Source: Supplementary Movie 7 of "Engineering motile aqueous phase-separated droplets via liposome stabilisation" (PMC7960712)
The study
The authors make all-aqueous emulsions from two polymers, polyethylene glycol (PEG) and dextran. Cell-sized droplets of the dextran-rich phase sit in a continuous PEG-rich phase. In most experiments, lipid vesicles (liposomes) are added to the emulsion; the authors then add pure water at one side of the chamber to create a polymer gradient and film the droplets. There are no living cells.

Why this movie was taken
It is the comparison without liposomes. Droplets were prepared as in the other experiments but with no liposomes, and water was added. The single grey panel looks like transmitted light (not stated for this movie); no fluorescent marker is described for it. The standard protocol uses 100 µl emulsion and 50 µl water in a round chamber 10 mm wide and 2 mm deep. The side of water addition and its timing relative to the first frame are not stated. The printed clock runs from 00:00 to 02:00, probably minutes:seconds, over 121 frames (about 1 s apart). Scale bar 100 µm.

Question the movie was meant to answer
How do droplets without liposomes behave over time after water is added, in position, speed, size and number?

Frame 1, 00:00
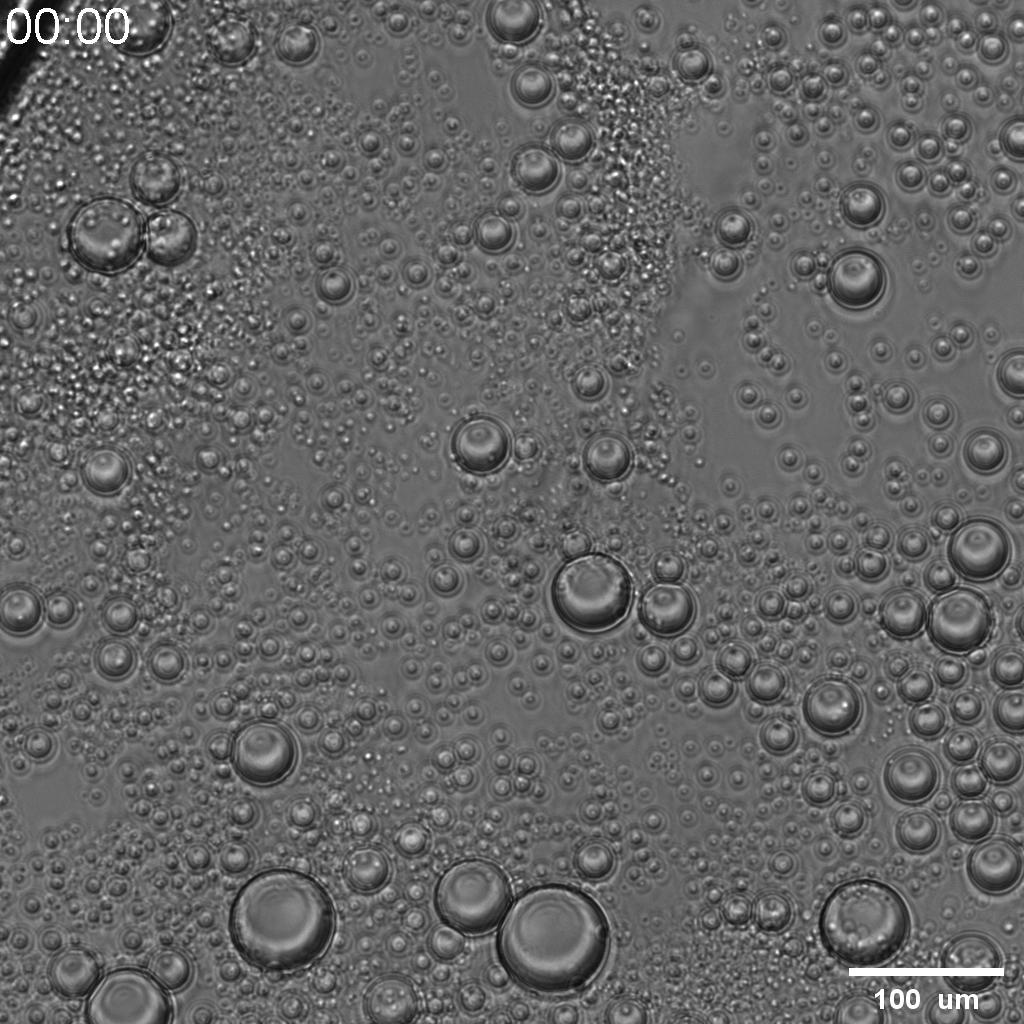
This is a cell-free emulsion in which two water-soluble polymers have demixed: dextran-rich droplets sit in a PEG-rich continuous phase, visible because the two phases refract light differently. Both phases are mostly water, so in such systems interfacial tension is very low, and water and small solutes cross the boundary freely. Dextran-rich phase is usually the denser, so the larger droplets have probably settled toward the chamber floor. In related emulsions, liposomes gather at the interface and hinder fusion; here that coat is absent, leaving bare polymer interfaces. Added water should dilute the polymers unevenly, which could move droplets by bulk flow or by interfacial tension differences along their surfaces, and could shrink or dissolve them where the mixture nears the one-phase region. The control asks which of these responses occur without liposomes.

At 00:00 the mixture is clearly phase-separated and very polydisperse, from specks of a few micrometres to round droplets about 70 µm across. Several large droplets appear to touch yet remain separate, so fusion is not instantaneous, or they lie at different heights. Fine droplets crowd into patches beside nearly empty zones, suggesting incomplete mixing or earlier flow. Small bodies within or overlying some large droplets may be trapped PEG-rich phase. One frame cannot reveal motion or the gradient's direction.

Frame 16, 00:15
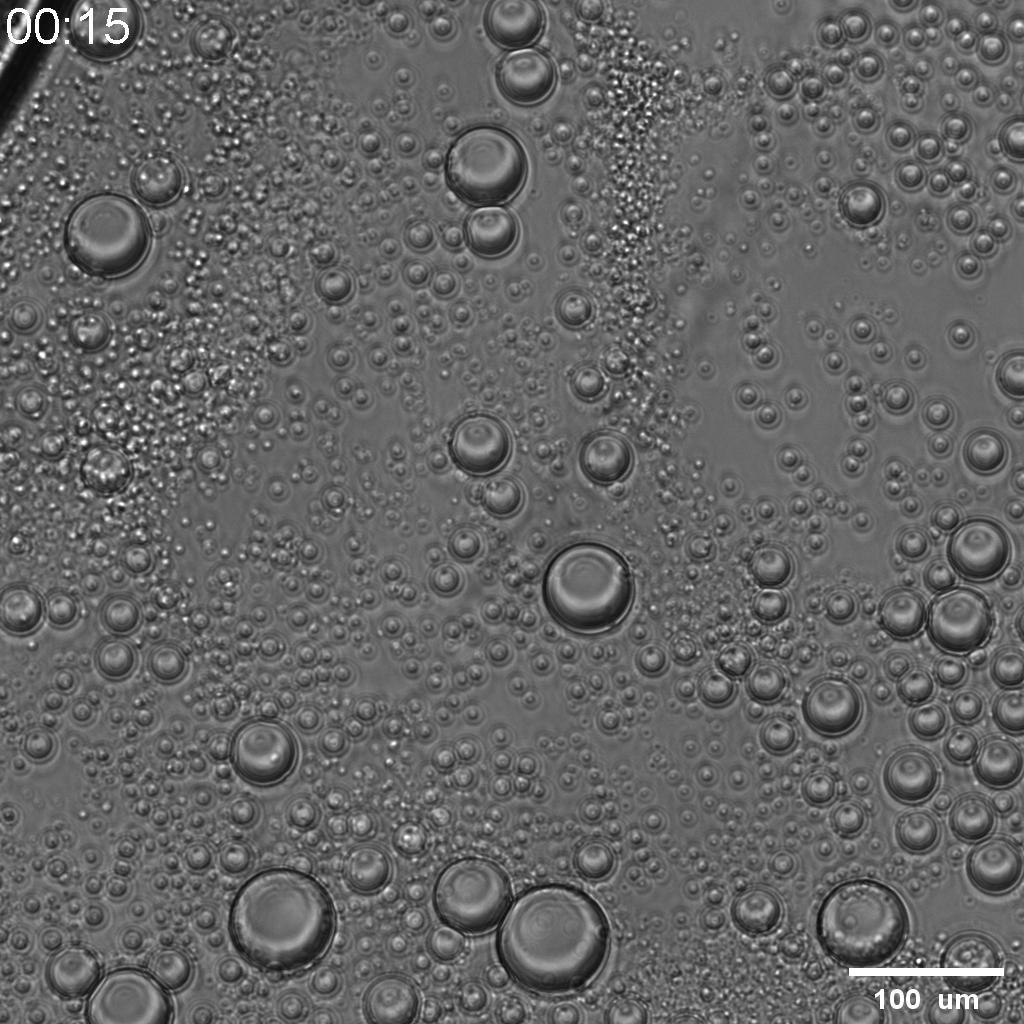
Dextran-rich droplets are now coalescing and some are travelling, as expected of liquid droplets with no liposome coat. Near the upper-left edge and in the centre, touching pairs merge within about 5 s, and each product is round, with roughly the diameter expected from adding the two volumes. These droplets grow by fusion, with no clear sign of swelling or dissolution. Interfacial tension probably rounds them once the thin PEG film between them drains. Yet the large pair near the bottom still touches without fusing, so drainage varies or the two sit at different heights.

One droplet of about 40 µm travels leftward at roughly 20 µm/s, crosses the band of fine droplets and ends in a larger droplet, apparently by fusing with those it met. Several upper neighbours also shift, but many droplets on the right and below stay put. The whole chamber is therefore not drifting: local flow at another height or interfacial-tension gradients could drive this, with stationary droplets perhaps held at the floor.

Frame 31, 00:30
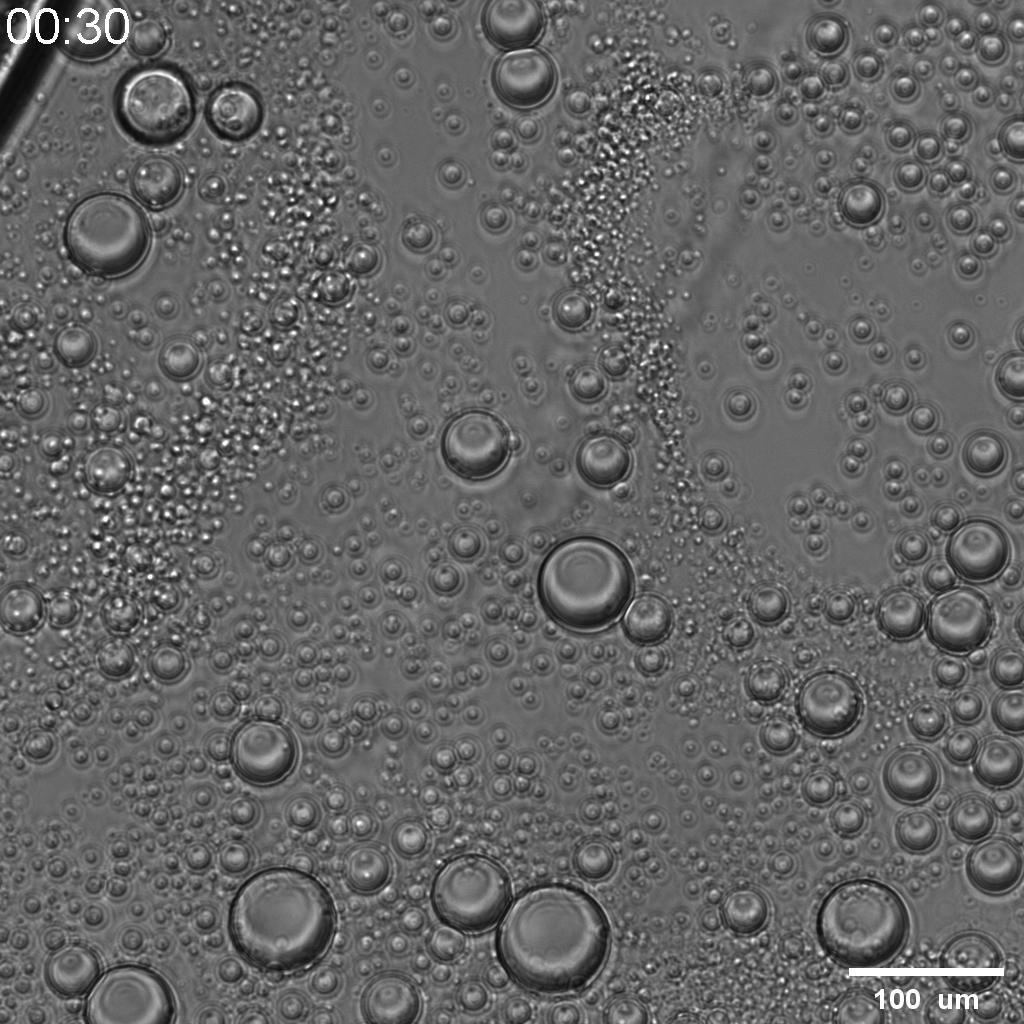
Droplets still travel and fuse without liposomes, and neighbours now move in different directions. A touching pair, about 50 and 35 µm across, travels roughly 200 µm leftward, speeding up to nearly 20 µm/s and then slowing beside stationary droplets. Meanwhile many fine droplets in the left band drift mainly down the field and only slightly rightward, at about 4 µm/s, slipping past fixed ones. Uniform drift cannot do this. Recirculation with different flows at different heights is the likeliest cause, perhaps because added water creates density differences; interfacial-tension or polymer-gradient forces that depend on droplet size could also contribute.

Contact still does not guarantee fusion: the travelling pair separates without merging, and the bottom pair remains in contact. Elsewhere, a central droplet absorbs its smaller neighbour within about 3 s. The larger droplet below it apparently absorbs one arriving from the right, before another reaches its edge. Both products match the summed volumes, so coalescence explains their stepwise growth. Isolated droplets show no dissolution; their outlines have instead widened slightly since the start, by up to about 1 µm, which could be swelling, spreading on the floor or a focus effect.

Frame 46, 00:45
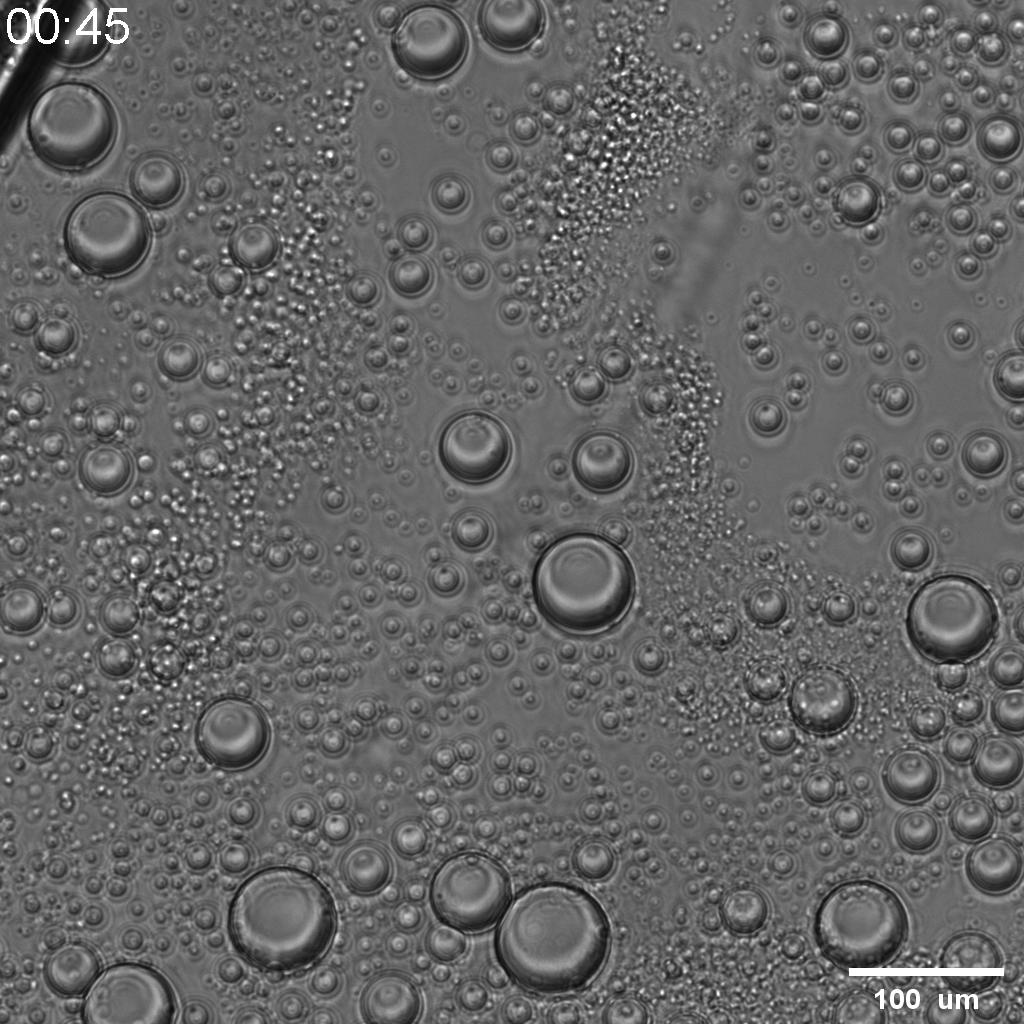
Without liposomes, droplet fusion keeps coarsening the emulsion. The travelling upper-left pair, which had separated, now merges between 00:32 and 00:35, so its fusion was delayed rather than prevented. Near the right edge, three clustered droplets become one in about the same time, while the largest central droplet absorbs its neighbour. The new droplets are round, with roughly the summed volumes. Fusion explains these sudden steps, but isolated resting droplets also keep widening slowly, by 1 to 2 µm since the start; gradual water uptake, spreading on the floor, capture of fine droplets or a focus shift could do that. The bottom pair remains in contact.

Motion is still intermittent. At the top, a droplet arrives from the right at nearly 20 µm/s and fuses with a resting one; the product then leaves leftward at about 13 µm/s. Perhaps the merger or its larger size frees it from a weak hold on the floor. The merged upper-left droplet slows to about 3 µm/s. Mid-sized droplets move left through fine ones that drift mainly down the field at about 4 µm/s, so motion still depends on size or height, and these frames cannot separate the two.

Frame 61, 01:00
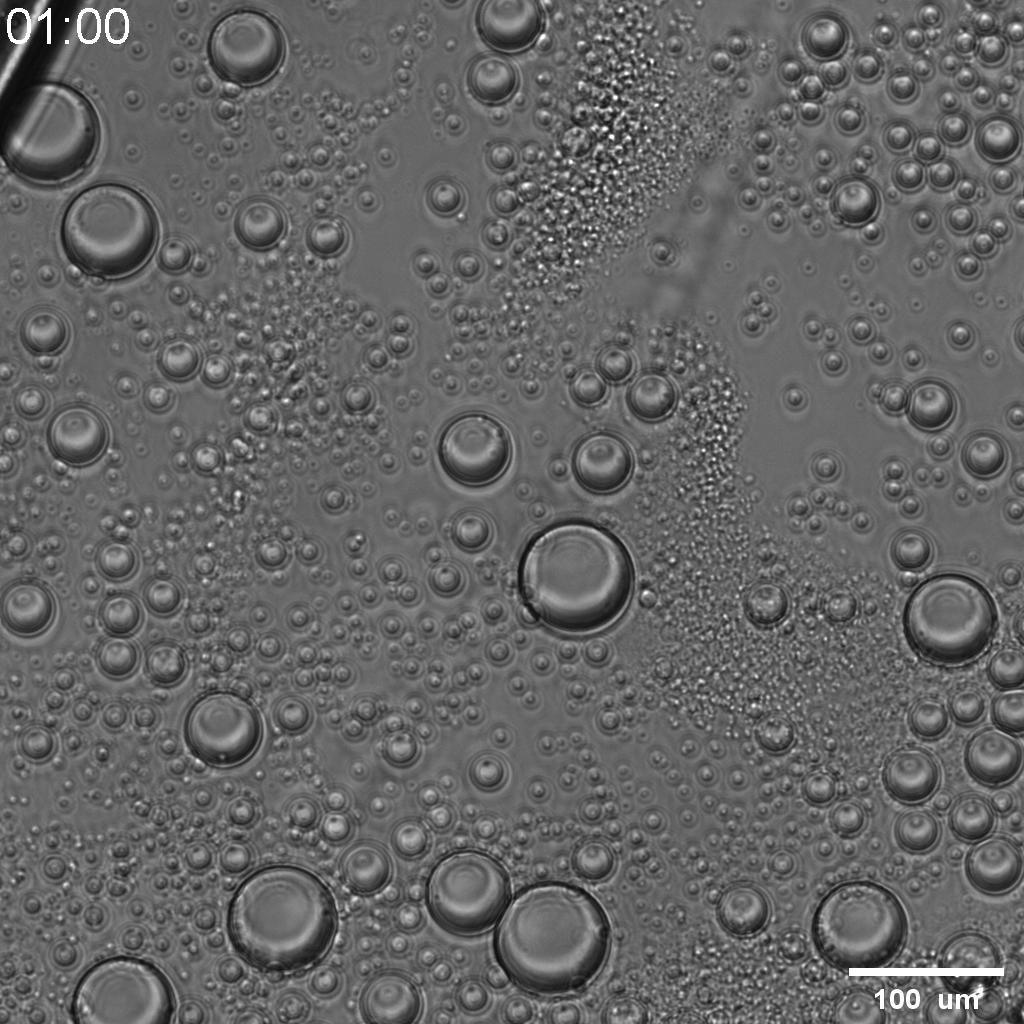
Without the liposome coat, droplet fusion now proceeds in chains, with drifting droplets feeding those at rest. A droplet of about 43 µm crosses roughly 120 µm toward the largest central droplet at about 12 µm/s and touches it at 00:55. By 00:56 the two share one smooth oval outline, and by 00:57 they are one round droplet, so film rupture and rounding here take only 1 to 2 s as interfacial tension pulls the contents together. In the upper left, a mid-sized droplet drifts in and merges with its neighbour by 00:55; their product then joins the large droplet beside it by 00:58, which ends close to the summed volume. Transport thus probably sets the fusion rate by creating contacts, while film drainage adds a variable delay: the large bottom pair still has not merged.

The droplet travelling leftward along the top slows from about 10 to 6 µm/s without visible contact with other large droplets, suggesting weakening local flow or growing drag near the floor. Many right-hand droplets remain still. The left fine-droplet band thins, through fusion, dispersal or dissolution. Isolated resting droplets have widened by about 2 µm since the start, the opposite of dissolution, though spreading on the floor or focus could mimic slow swelling.

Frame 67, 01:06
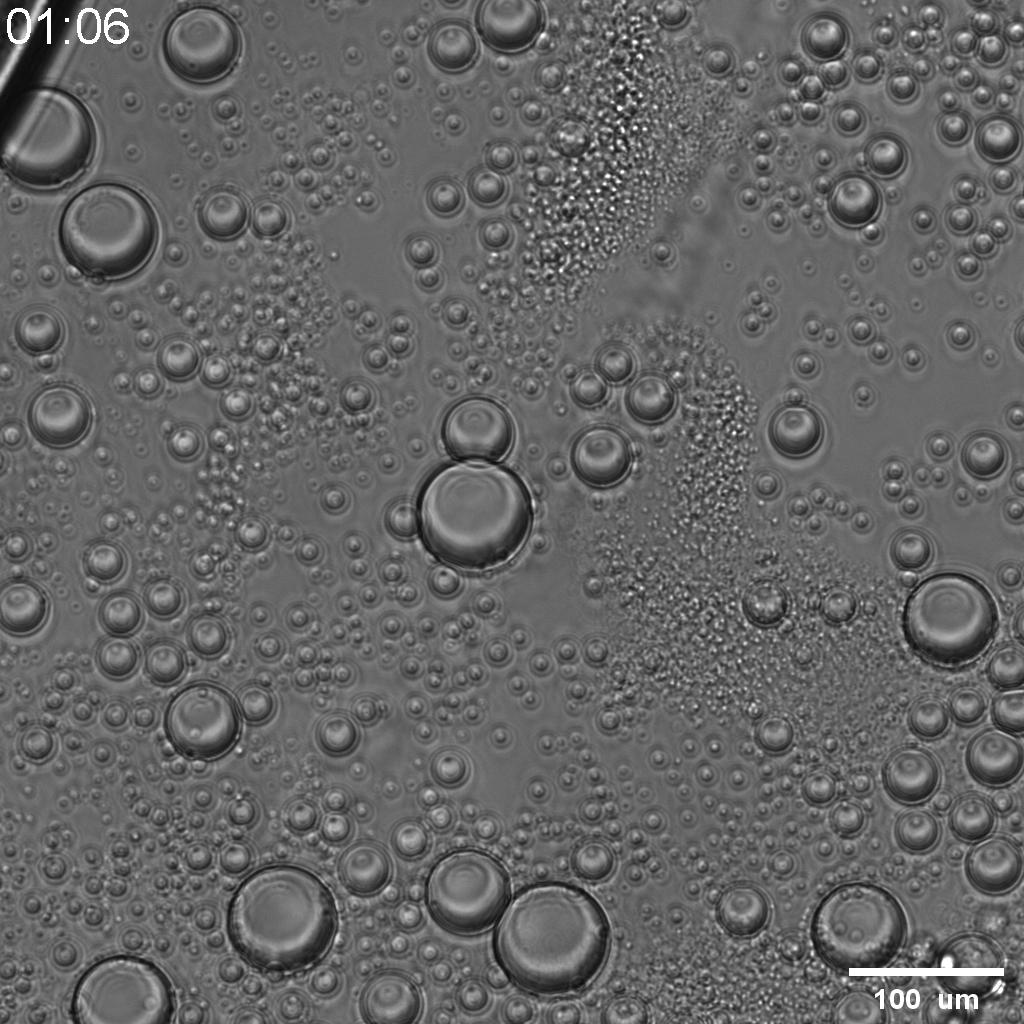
Without a liposome coat, even the largest central droplet (about 74 µm) can travel. It stays almost still until 01:01, then moves toward the upper left, peaking near 19 µm/s. This fits the earlier idea that absorbing a neighbour weakens a droplet's hold on the floor, but it starts about 5 s after its last large fusion, so a change in local flow is equally possible. It drives a smaller droplet ahead of it and nudges a roughly 46 µm one upward from about 01:04. Neither has fused by 01:06, so encounters do not alone set the fusion rate, and the PEG film between them probably still has to drain. Fine droplets spread into the space it leaves, consistent with displaced fluid flowing in behind it.

At the upper right, three small droplets apparently become one of about 26 µm, close to their summed volume. Droplets above continue leftward while the bottom pair stays unfused, and no large isolated droplet shrinks, so dissolution remains unsupported.

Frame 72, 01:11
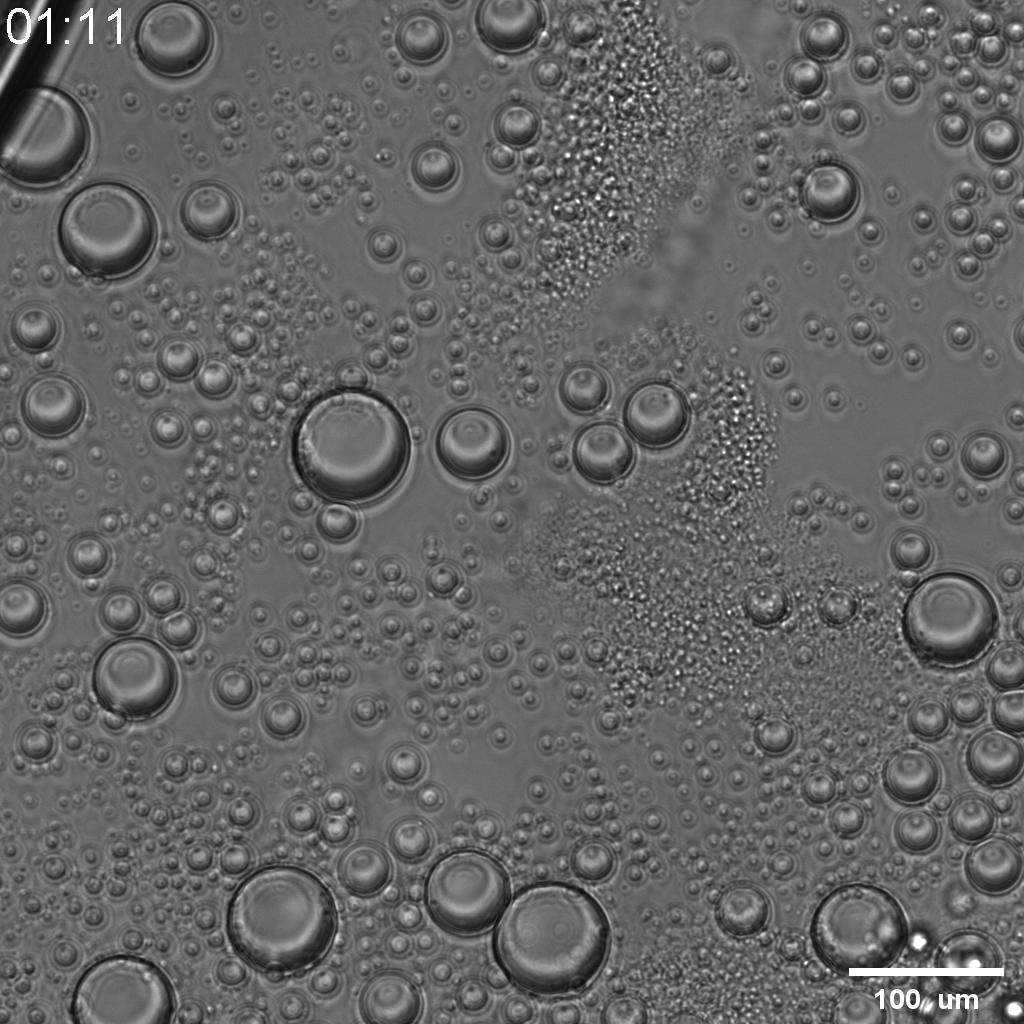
Coalescence is now widespread, and drift brings the bare dextran-rich droplets into contact. A roughly 35 µm droplet crosses the fine-droplet band leftward at about 20 µm/s and merges with its neighbour between 01:10 and 01:11. Fine droplets overlap its image partway and it emerges unchanged in size, so the two populations probably lie at different heights, as suspected. At lower left, a moving droplet reaches a small cluster near 01:08 and takes in one member by 01:10 and a second by 01:11, growing from about 49 to 54 µm, close to the summed volume. Pairs in the upper left, upper centre and upper right also become single round droplets.

Contact still need not mean fusion. The largest droplet travels steadily at about 18 µm/s, slips past its roughly 46 µm neighbour and separates from it by 01:10, while the small droplet ahead is displaced around its edge. Such sliding may keep renewing the PEG film before it can drain. The bottom pair stays unfused, and large resting droplets keep their size.

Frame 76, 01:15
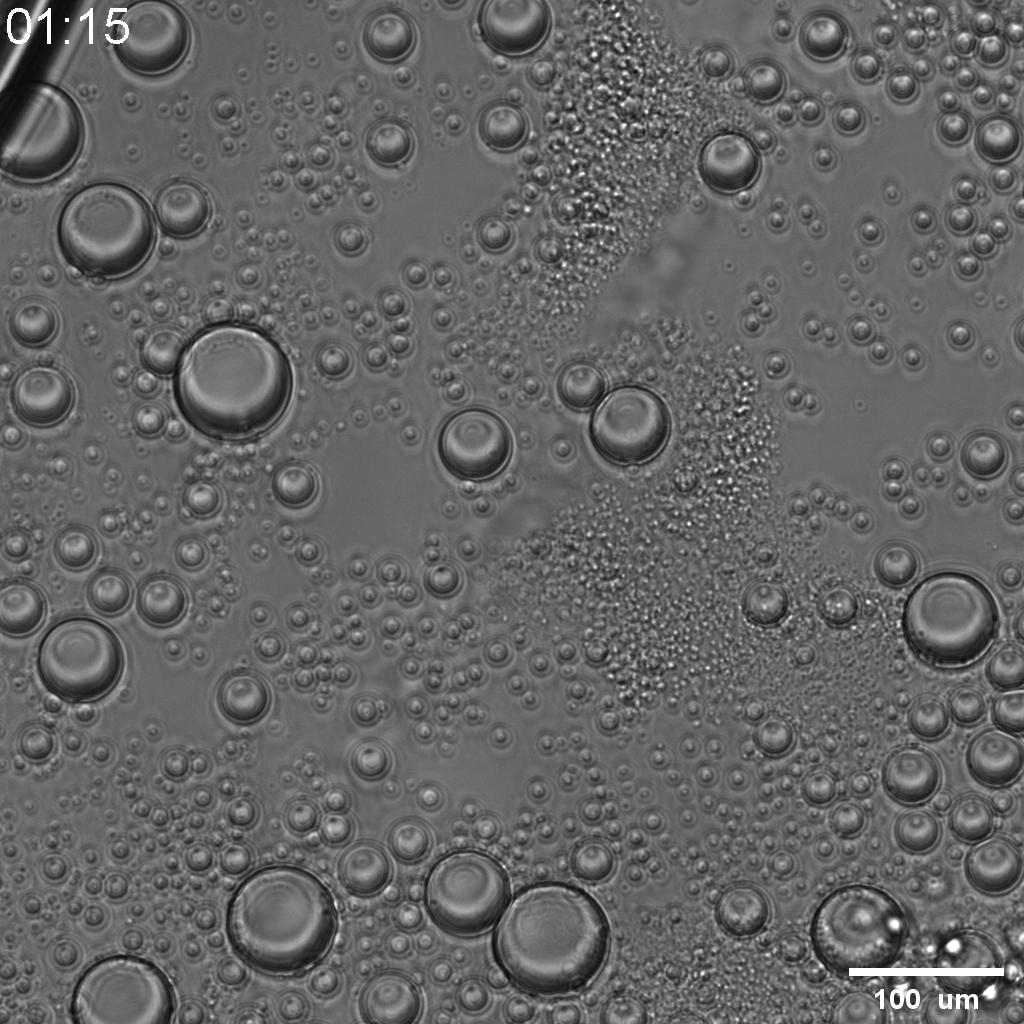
Without liposomes, drift and delayed film drainage keep turning droplet encounters into fusions, leaving fewer, larger droplets. In the central trio, droplets of about 40 and 43 µm stay in contact until 01:14, then become one of about 52 µm by 01:15, matching their summed volume; the third still touches without merging. At lower left, two droplets meet at 01:13 and fuse within about 1 s. Film drainage evidently ranges from about a second to much longer, and the bottom pair remains unfused.

The largest droplet travels up and leftward at about 22 µm/s, leaving a wake sparse in fine droplets, while its former 46 µm neighbour stays still. Specks gather around its rim, so it may sweep some up, but absorbing them would barely change its size. Two droplets ahead of it fuse by 01:13, and their product now touches it. At upper right, another droplet accelerates leftward from about 12 to 22 µm/s, so local driving has not faded everywhere. Large resting droplets keep their size.

